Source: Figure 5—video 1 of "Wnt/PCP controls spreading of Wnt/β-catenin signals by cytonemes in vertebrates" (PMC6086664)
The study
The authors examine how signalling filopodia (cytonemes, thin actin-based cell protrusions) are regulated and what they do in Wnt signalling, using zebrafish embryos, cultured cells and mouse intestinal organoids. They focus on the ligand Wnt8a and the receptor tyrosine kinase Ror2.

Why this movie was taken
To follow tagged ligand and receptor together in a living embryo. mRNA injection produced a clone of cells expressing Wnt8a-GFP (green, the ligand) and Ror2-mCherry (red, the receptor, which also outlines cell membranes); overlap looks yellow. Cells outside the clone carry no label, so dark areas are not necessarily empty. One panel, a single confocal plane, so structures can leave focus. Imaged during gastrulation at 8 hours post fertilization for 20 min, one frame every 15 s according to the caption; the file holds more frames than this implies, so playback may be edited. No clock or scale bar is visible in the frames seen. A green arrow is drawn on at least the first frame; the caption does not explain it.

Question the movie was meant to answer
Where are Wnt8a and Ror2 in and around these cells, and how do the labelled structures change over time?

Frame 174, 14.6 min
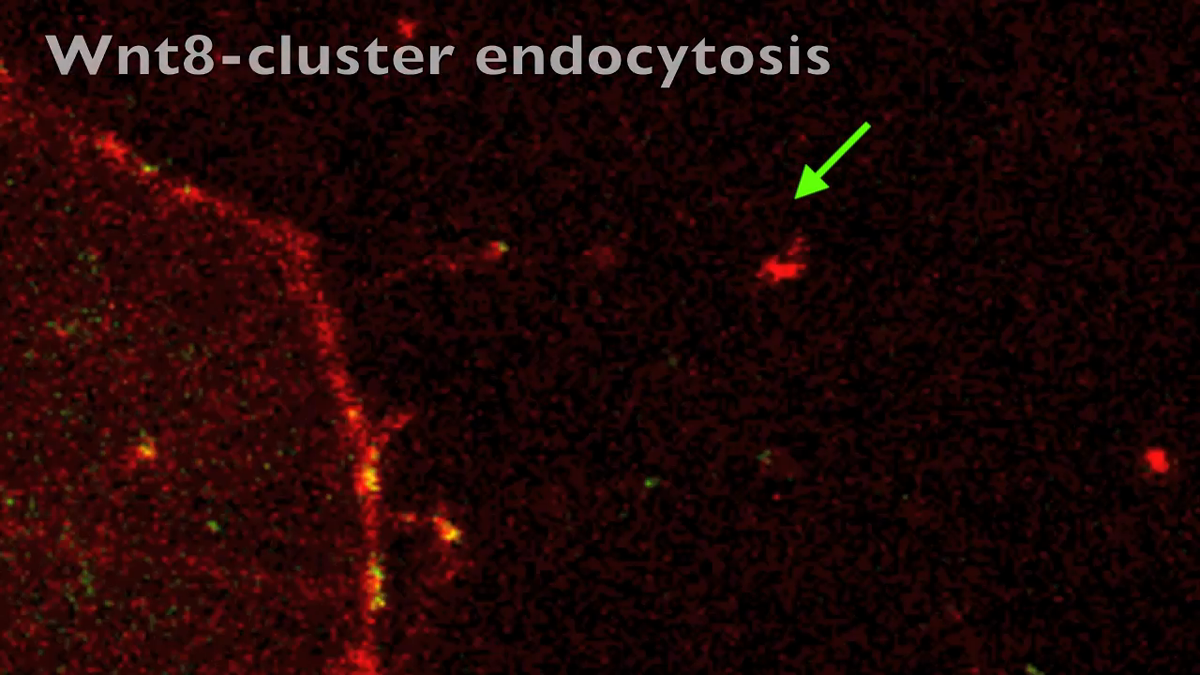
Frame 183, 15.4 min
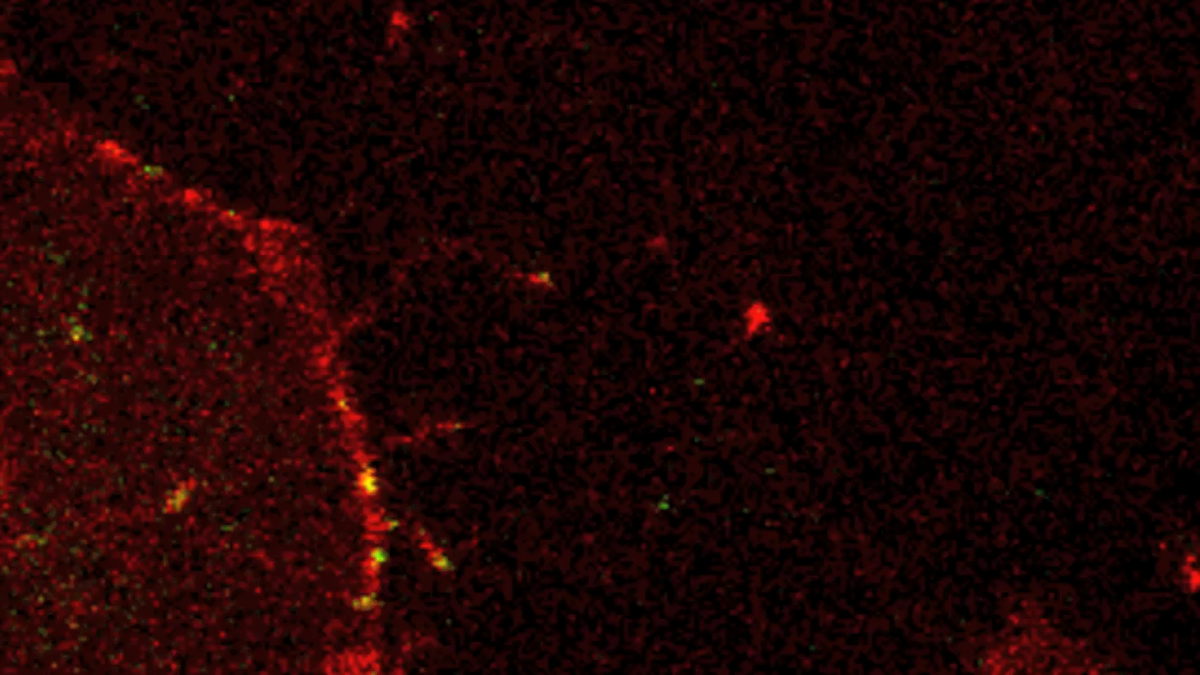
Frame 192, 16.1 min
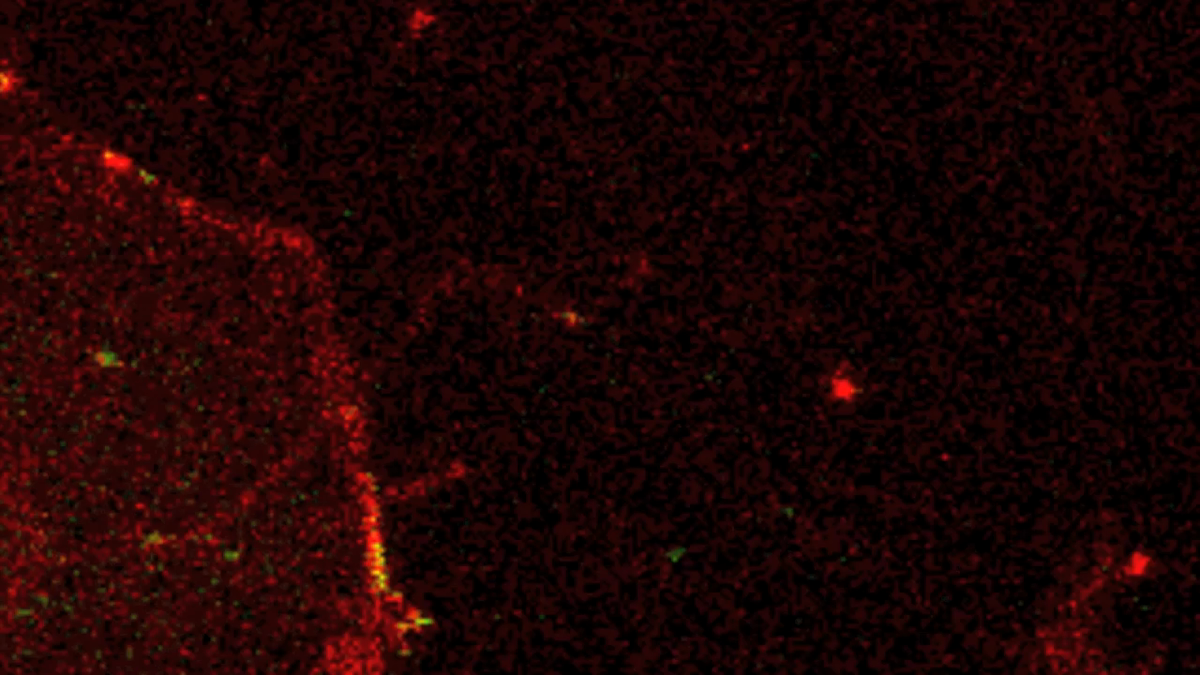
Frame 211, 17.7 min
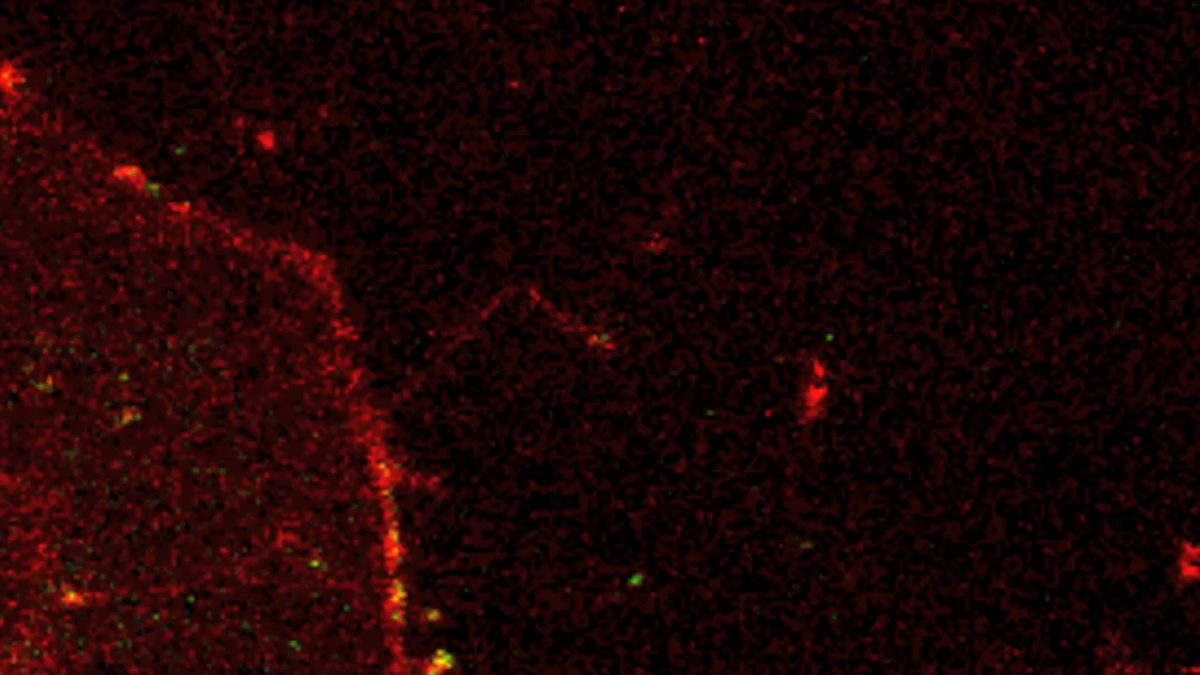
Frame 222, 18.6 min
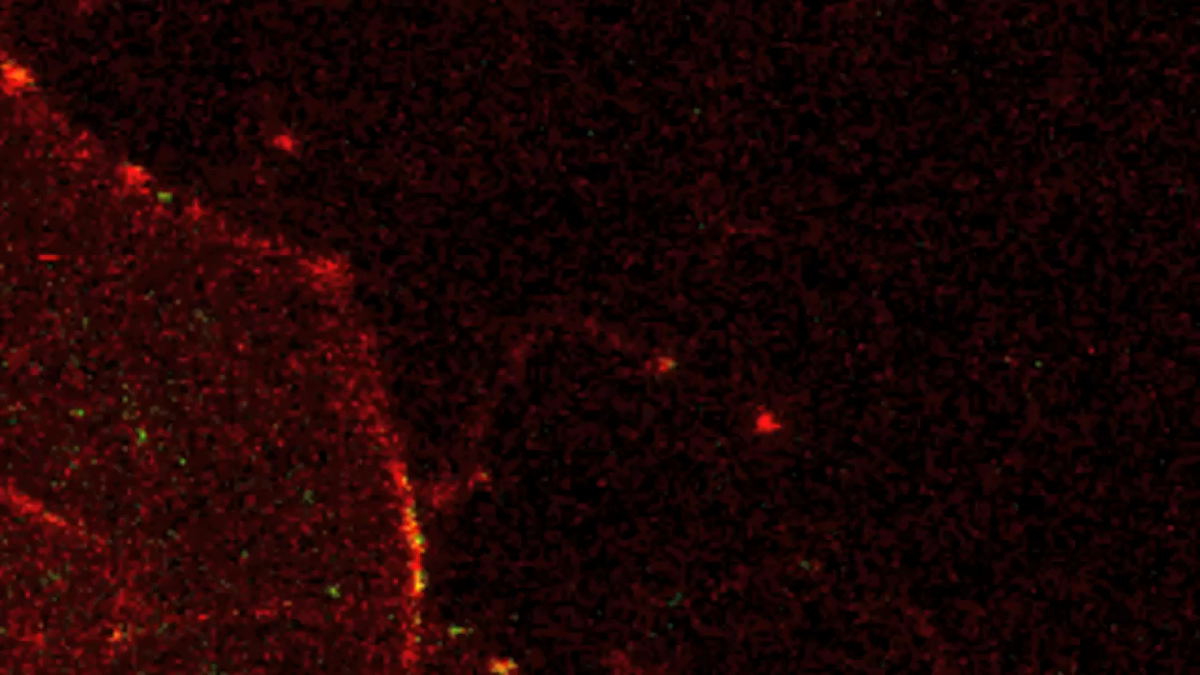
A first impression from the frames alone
The transferred cluster loses detectable Wnt8a in one image step while Ror2 stays bright to the end. Seen: the cluster is double-positive up to about frame 171. In the next distinct image (frame 174) it is an irregular Ror2 patch with no clear Wnt8a. It is followed to frame 238 and Wnt8a never clearly returns. Clusters on the source cell keep Wnt8a in the same images, so this is not general GFP loss, and Ror2 stays bright, so simple defocus fits poorly. Known: GFP dims in acid more than mCherry does. Inference: rapid endosome acidification, ligand-receptor dissociation, or selective Wnt8a removal. The abruptness (one step, nominally 15 s) is the unusual part and might report the moment of scission or sorting. The neighbour's membrane is unlabelled, so entry is not seen.

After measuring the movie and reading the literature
Delivered signal packet suddenly loses its Wnt colour
In one of one followed cases, a packet of Wnt8a and its receptor Ror2 broken off a cell's thin protrusion in a living zebrafish embryo loses all clear Wnt8a signal between two pictures about half a minute apart, while a spot of similar Ror2 brightness stays visible; a single optical plane cannot tell quenching, separation or a mistaken track apart.

What cannot be tested comes first. One cluster was followed, in one optical plane, without receiver or endosome markers, so the cause of what is seen stays open.

A source cell sends out a cytoneme tipped by a Wnt8a-Ror2 cluster. The tip breaks away near frames 141-144 and travels several micrometres through unlabelled tissue. For four distinct images it carries both labels, with an apparent green/red ratio of 0.42-0.46. In the next image the red spot is irregular and its green is at the bleed-through floor, 0.092. Corrected Wnt8a falls from 29.3k to 0.3k while Ror2 stays near its former level. Bright clusters on the source cell keep Wnt8a. The observation is sound for this 1 of 1 cluster. The step is about 28-29 s, not 15 s, from matching images to time-stamped panels.

Some measurements point the other way. Weak green, up to a tenth of the original, is at the spot in three later images, and unidentified green specks appear nearby in others. A dim attached tip also falls in the same step, from 0.48 to 0.32, and later nears the floor before recovering. The cluster moves over 4 um between some images, and Ror2-only particles of similar brightness and speed share the field and are the great majority of isolated spots in Figure 4-video 1.

True loss from one particle remains my first choice (about 50%), with a particle swap (about 28%) and separation of two touching bodies (about 17%) as serious rivals. Gradual acidification alone fits poorly; fusion with an acidic compartment or ligand leaving Ror2 are untested. No clear repeat was found in 2 other movies, one case being ambiguous, but the search had little power.

The paper describes endocytosis of the joint cluster and, in passages read, does not mention the loss. Figure 5-figure supplement 1B nevertheless shows it: both channels have the spot at 11:20, only Ror2 at 12:00. Figure 5C stops at 11:20. The nearest paper reports transferred Wnt5b-Ror2 staying together; another shows Wnt8 accumulating when acidification is blocked. What is left as new is the one-step timing in a single cluster. Fast 3D imaging with an acid-tolerant ligand tag and receiver markers would settle it.

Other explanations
(1) Track swap with a Ror2-only particle, the double-positive one leaving the plane (about 28%). For: Ror2-only particles of similar brightness and mobility share the field (60-84k; jumps up to about 95 px); about 98% of isolated spots in the Z-projected Figure 4-video 1 have little green; single plane. Against: both events must fall in one step, within 49 px, with similar flux and no nearby candidate beforehand. The swap rate was not measured. (2) Two touching bodies, Wnt8a-rich and Ror2-rich, separate and the Wnt8a part leaves the plane (about 17%). For: two lobes of unequal g/r (0.25 and 0.49) in the image ending at 144; an ambiguous side-by-side case in Figure 2-video 1; later green specks nearby. Against: no colour parting beyond the general offset; Ror2 flux did not fall. (3) Simple defocus, bleaching, display or codec artefact (about 5%). Against: Ror2 does not dim, bright attached clusters keep GFP, and the paper's single-channel panel shows the same. For: the weak attached tip also dims.

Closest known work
Nearest opened: PMC10764289, zebrafish Wnt5b-Ror2 handed over by cytonemes, dynamin-dependent uptake, Ror2 with Rab5 in contacted cells. Same receptor and tissue; different ligand, and it reports the complex staying cohesive in the receiving cell. PMC4163645 (opened): zebrafish Wnt8 with Rab5/Rab7, and bafilomycin makes Wnt8 accumulate, so acid-dependent removal of Wnt8 is known; no single-particle time course with Ror2. PMC10523461 (opened): WNT5A-ROR2 stable over 30 min in receiving cells; transferred ROR2 reaches acidic compartments. PMC3888416 (opened): Wnt8a-Venus puncta in receiving tissue mostly lack donor RFP-GPI. PMC7324525 (opened): eGFP-Wnt-3a tool, nothing on quenching in the passages read. PMC4207750 (not opened, abstract). Left as new: only the one-step timing of Wnt8a loss with Ror2 retained, in 1 cluster.

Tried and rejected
Duplicate or spliced frames: not the cause. Drawn arrow contaminating green: masked. Green displaced by sequential scanning: none within 110 px in the loss image. Gradual colour separation: not seen. Global GFP loss: rejected for the bright attached clusters, though the dim tip also fell. Automatic loss search: not informative either way, since it misses the known event and flags more gains than losses in two movies. Not done: inspection of the frame-126 hit and of 4 Figure 4-video 1 candidates; a swap-rate estimate.

